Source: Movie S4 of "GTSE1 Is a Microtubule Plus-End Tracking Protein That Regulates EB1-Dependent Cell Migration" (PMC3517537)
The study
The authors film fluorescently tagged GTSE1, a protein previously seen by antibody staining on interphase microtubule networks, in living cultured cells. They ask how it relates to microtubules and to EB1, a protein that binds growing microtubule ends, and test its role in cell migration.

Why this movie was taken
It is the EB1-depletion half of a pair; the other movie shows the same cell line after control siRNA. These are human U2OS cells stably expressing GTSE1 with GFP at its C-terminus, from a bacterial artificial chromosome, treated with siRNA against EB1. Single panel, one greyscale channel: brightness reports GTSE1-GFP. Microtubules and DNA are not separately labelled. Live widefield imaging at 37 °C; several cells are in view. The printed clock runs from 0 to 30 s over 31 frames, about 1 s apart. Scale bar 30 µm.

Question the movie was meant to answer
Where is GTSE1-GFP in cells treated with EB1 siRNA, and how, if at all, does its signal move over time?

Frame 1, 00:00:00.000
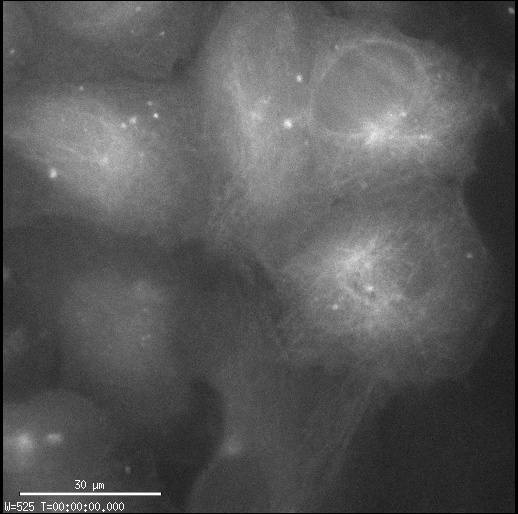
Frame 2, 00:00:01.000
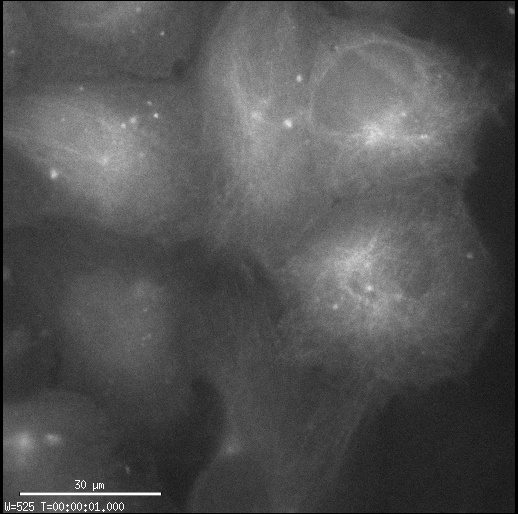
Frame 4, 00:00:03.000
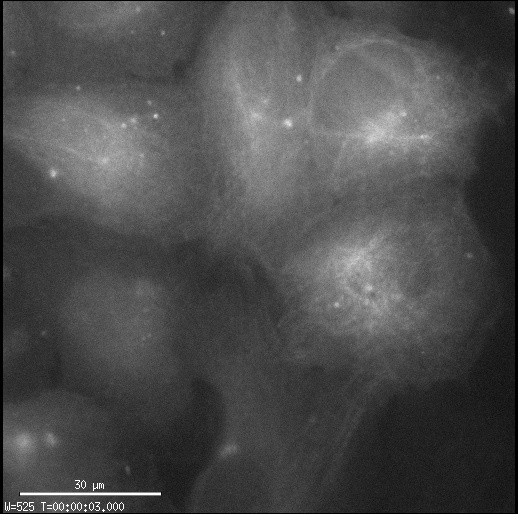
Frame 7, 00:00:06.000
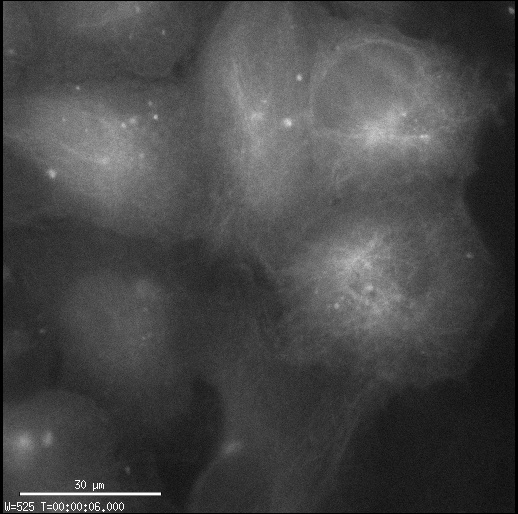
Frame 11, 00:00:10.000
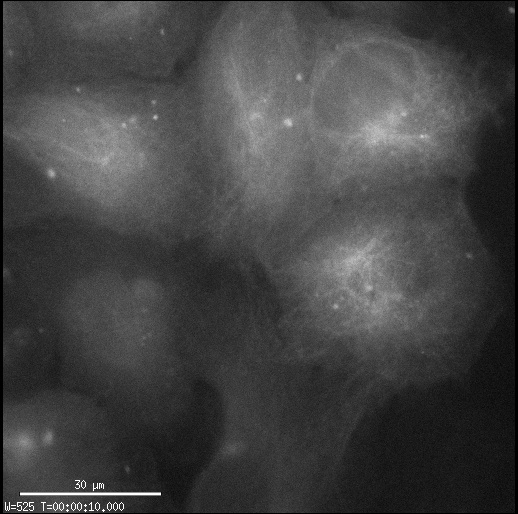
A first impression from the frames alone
GTSE1-GFP lies along continuous fibres with no outward comet stream after EB1 siRNA. Seen: fibres converging beside nuclei stay labelled for 30 s, and no procession of points runs outward. Known: EB1 recruits partner proteins to growing ends as moving comets. Inference: GTSE1 probably has a wall-binding mode that tolerates EB1 loss, or one exposed when tip recruitment fails. The movie cannot tell whether EB1 loss increases wall binding or only removes the comets that hid it.

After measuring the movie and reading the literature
Without EB1, GTSE1 stays along microtubule walls
In five of five measured cells treated to remove the microtubule-end protein EB1, fluorescent GTSE1 shows essentially no bright dots streaming along fibre ends but still coats the fibres, as the source paper already reports.

GTSE1 marks growing microtubule ends in interphase cells. If EB1 puts it there, removing EB1 should abolish the moving comets, and any label left behind must be held another way. The first reader saw continuous fibres without an outward stream and proposed wall binding that survives EB1 loss. Both hold up, and both are stated in the source paper.

Some needed tests cannot be run here. The movie has no tubulin, EB1 or growth-marker channel, and only one EB1-siRNA movie exists. Fibre identity and knockdown are borrowed from Movie S1 and the blot.

Five of five EB1-siRNA cells lack a comet stream: four gave no directed track and one gave a single track. SKIP-mutant cells match (none in three of four, one in the fourth). All four control cells and all three wild-type cells gave 77 to 231. The movie loses 30% of its brightness, but the last 20 frames show the same difference. Control comets pasted onto it gave 191 tracks at full strength, only 7 at half strength and no gain at 0.3. Ordinary comets are excluded; dim ones are not. Kymographs agree.

Fibres remain labelled in five of five cells: first-to-last map correlation is 0.37 to 0.55 against at most 0.07 for displaced maps. Wild-type cells reach similar values, so persistence shows labelled fibres, not an effect of EB1 loss. Because S1 shows wall labelling with EB1 present, EB1 loss does not create it. Fibre contrast is lower here than in control, which lends no support to increased binding, though display scaling weakens that comparison.

Motion is not strictly zero. Pooled correlation gives a faint outward component near 0.4 µm/s in three of three cells tested, about 0.02 against 0.3 in control. Against it, one cell shows none at two seconds, and another has a tangential null nearly half its radial value. SKIP-mutant cells show a similar residue, so lengthening coated microtubules is the simplest inference. I do not treat this as a discovery.

The paper says GTSE1-GFP 'no longer tracked microtubule tips after EB1 depletion, but still associated with the microtubule lattice'. It shows the still and blot, the mutant, direct lattice binding and EB1 binding. Cep169, a different +TIP opened for comparison, likewise needs its EB1-binding motifs for end localisation. The finding is correct, but it is this movie's intended message; interest is low.

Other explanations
Bleaching, focus or low sensitivity hides comets: against, late frames agree and pasted control comets at full strength are recovered; for, only 191 of a possible 635 are recovered and half-strength comets are nearly lost. About 3% as main cause.
Microtubules stop growing after EB1 loss: against, the SKIP mutant gives the same picture without EB1 siRNA, and a faint control-speed component remains; untested without a growth marker. About 5% as contributor.
Fibres are not microtubules: against S1 and in vitro binding. About 1%.
Residual EB1 or EB3 gives weak comets, explaining only the faint outward signal: the S4 movie has no EB1 or EB3 marker; against, the SKIP mutant has a similar residue. About 15% for the residue. Spurious correlation for the residue: about 20%, given the left cell's tangential null.

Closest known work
PMC3517537 (source, passages opened): same observation and same interpretation, with biochemistry. Left over: per-cell counts and a weak outward residue, neither changing the conclusion.
PMC4613824 (Cep169, passages opened): U2OS +TIP whose SxIP mutants lose end localisation at EB1 comets; different protein, motif mutation rather than EB1 siRNA, and no retained lattice label in the passages read.
PMC9917429 (light-sensitive EB1; abstract opening only, a check, not opened): acute EB1 inactivation in neurons, not GTSE1.

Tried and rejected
Bleaching, drift, duplicated frames and saturation as the cause. Tracker failure for normal-strength comets; not rejected below half strength. Strictly no outward motion, with the mixed tangential null noted. Increased lattice binding after EB1 loss: no support in local contrast, comparison weak. Fibre persistence as a mark of EB1 loss: rejected, S5 cells overlap.

